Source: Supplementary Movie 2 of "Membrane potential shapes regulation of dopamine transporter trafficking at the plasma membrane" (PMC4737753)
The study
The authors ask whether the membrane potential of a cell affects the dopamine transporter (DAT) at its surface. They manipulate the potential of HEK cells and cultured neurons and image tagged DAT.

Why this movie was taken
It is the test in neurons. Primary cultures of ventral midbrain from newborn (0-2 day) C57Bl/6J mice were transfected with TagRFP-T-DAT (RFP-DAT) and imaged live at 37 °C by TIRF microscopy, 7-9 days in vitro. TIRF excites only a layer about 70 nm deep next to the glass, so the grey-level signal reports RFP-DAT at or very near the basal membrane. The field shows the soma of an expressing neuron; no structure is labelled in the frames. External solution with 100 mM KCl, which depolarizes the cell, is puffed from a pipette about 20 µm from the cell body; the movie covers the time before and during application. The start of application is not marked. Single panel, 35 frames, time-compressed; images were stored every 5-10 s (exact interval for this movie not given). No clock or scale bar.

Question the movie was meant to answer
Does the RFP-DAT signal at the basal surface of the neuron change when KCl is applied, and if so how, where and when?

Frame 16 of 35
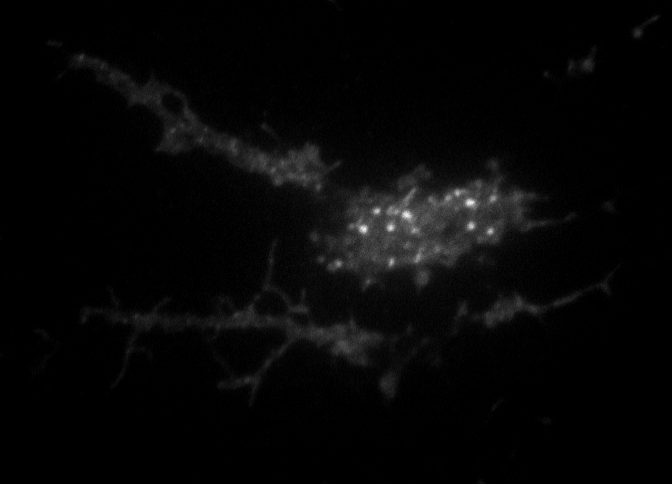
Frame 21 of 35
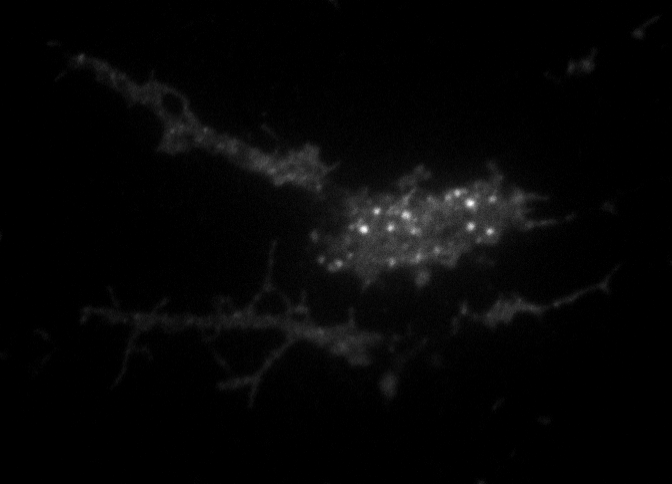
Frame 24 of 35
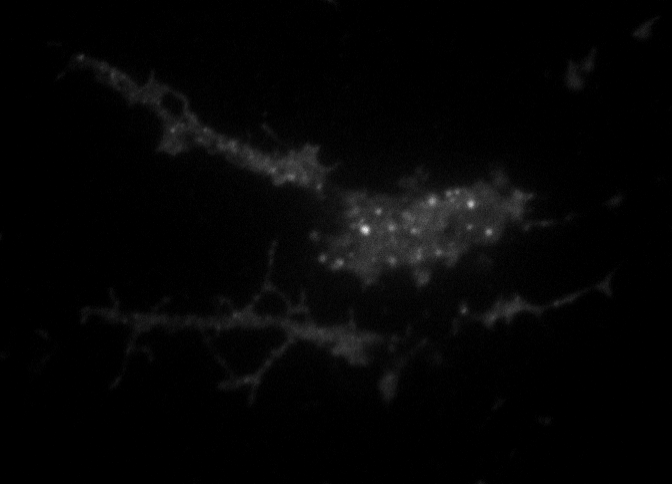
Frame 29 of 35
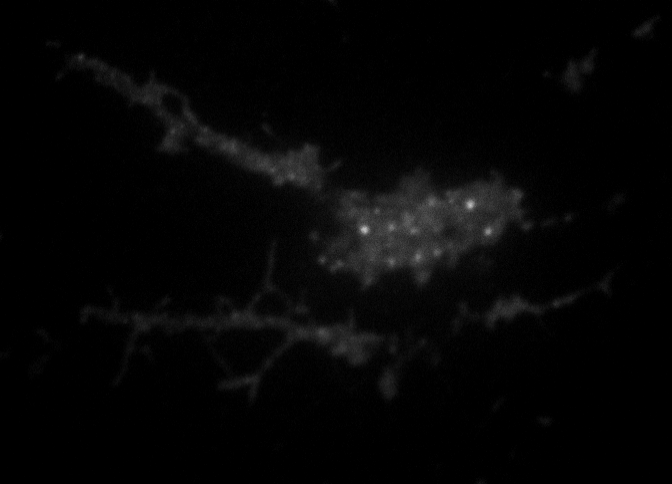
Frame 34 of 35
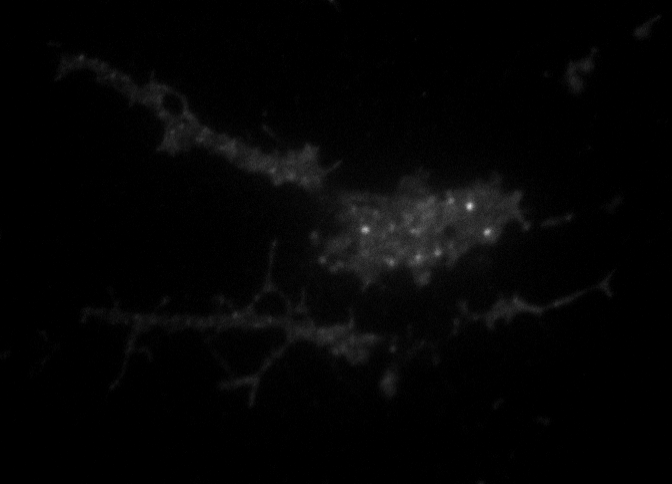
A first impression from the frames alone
Neighbouring spots have opposite fates during the same response. Seen: one bright spot toward the far end disappears between about frames 21 and 25 while two within a few spot-diameters persist to the end; the spot near the middle of the soma fades, while the brightest one at the end near the thick neurite survives. Lifting of a smooth membrane would not easily dim one spot and spare its close neighbours. Inference: the spots are at least two kinds of structure, for example releasable endosomes or pits that leave or disassemble, and stable clusters or tethered compartments.

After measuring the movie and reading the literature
Neighbouring transporter spots respond differently during one KCl response
In one neuron, while its signal drops during the KCl movie, 9 of 14 bright dopamine-transporter spots on its underside fade more than the membrane around them, some almost completely, whereas 5, some only a few spot-widths away, dim about as much as their surroundings.

The untested part comes first. No vehicle-puff movie, height marker or endocytic marker is available, and this is one neuron. What makes spots vanish is therefore inferred, and that KCl drives it rests on the paper's averaged controls.

The first reader's observation is real. Three bright spots under the far end of the soma lie about 20-24 pixels apart. Between frames 21 and 25 one fades to about 5% of its earlier amplitude and stays gone, while two neighbours keep 70-75%. The membrane around all three dims about equally (0.75, 0.77, 0.68). The survivors dim as much as their surroundings; the lost spot dims far more (spot/ring 0.07 against 0.97 and 1.03).

Across 14 bright soma spots, 9 lost more than their surroundings by a margin never reached in 112 overlapping pre-response windows, and 5 did not. Of 11 close pairs, 7 differed more than twofold. The main contrasts survive other apertures, an offset and gamma changes, though one resistant spot (12) is aperture-dependent. Drift, bleaching, saturation and splicing do not explain this.

In an evanescent field a common lift dims shallow and deep objects by the same fraction, so smooth lifting cannot by itself produce the trio. The reader's argument holds that far. It may supply the shared dip, and a very local detachment under a lost spot remains possible; upper-edge spots tended to lose more, uncorrected.

The inference of at least two kinds of structure is not shown. The 14 ratios run from 0.03 to 0.79 without a clear gap, and brightness, width, mobility and earlier trend predict nothing. Late regain occurs in 4 of 5 resistant spots but also in 2 of 9 others. One population leaving at random times fits equally well.

The HEK movie shows mixed fates, but spots are also lost outside its main drop, including 4 of 11 late in the movie, so I do not count it as a repeat. The hyperpolarized neuron lacks comparable spots.

The paper counts HEK puncta (Fig. 1d, Supplementary Fig. 1a) and internal puncta in neurons (Supplementary Fig. 8), but for this experiment plots only mean intensity (Fig. 7g). The nearest opened paper, PMC5896956, already shows stable and short-lived DAT clusters by TIRF under AIM-100. What remains new is a small one: uneven spot fates, measured against local membrane, in one depolarized neuron.

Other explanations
1. Smooth lifting or swelling as sole cause: <5%; contradicted by equal ring loss with unequal spot loss in the trio. It may explain the shared ~25% dip; neuronal swelling under KCl was not controlled in what I saw.
2. Very local invagination or detachment under some spots: about 20%, untested without a height marker. For: ring loss correlates with spot loss (rho 0.54, p 0.047) and upper-edge spots lose more (rho 0.60, p 0.023), neither surviving correction for 9 tests. Against: no spatial clustering of fate (Moran p 0.15), plane R2 0.27.
3. Spontaneous turnover, ruffling: about 10%. For: HEK spots are lost outside the main drop; spots 13 and 21 decline early. Against: in this neuron no pre-response spot/ring ratio fell below 0.65 and all 14 half-losses fall at frames 22-26.
4. Bleaching, drift, saturation, splice: <2%.
Within the best explanation, one population leaving at random times is as good as two classes; the movie cannot choose.

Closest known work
Nearest: PMC5896956 (opened, passages): TIRF kymographs of YFP-HA-DAT mark stable clusters beside shorter-lived ones that 'may represent vesicle scission events'. Same: stable and transient DAT spots coexist. Differs: AIM-100 drug, PAE cells, tens of minutes, no depolarization.
PMC4737753 (opened; source): KCl lowers DAT puncta number in HEK; not followed singly in neurons.
PMC5622129 (opened, passages): 5 min NMDA reversibly reduces DAT nanodomain localization in fixed neurons; reports mainly cytoplasmic DAT in somata, so these spots could be submembrane vesicles.
Left as new: spot-by-spot fates against local membrane in one depolarized neuron. Search was limited to open papers; PMC8010718, PMC7565815, PMC6380216 were seen in results only.

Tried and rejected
Two discrete classes: ratios graded. Prediction of fate by brightness, width, mobility, pre-trend or ring level: none. Spatial clustering or tilt plane: not significant. Halo from dispersal of spot 2: none. Aperture, offset or gamma as cause: main contrasts persist, spot 12 does not hold its value. Late regain as the survivors' mark: not clean. HEK as clean repeat: withdrawn after the turnover count. Movie 3 as negative control: unsuitable.

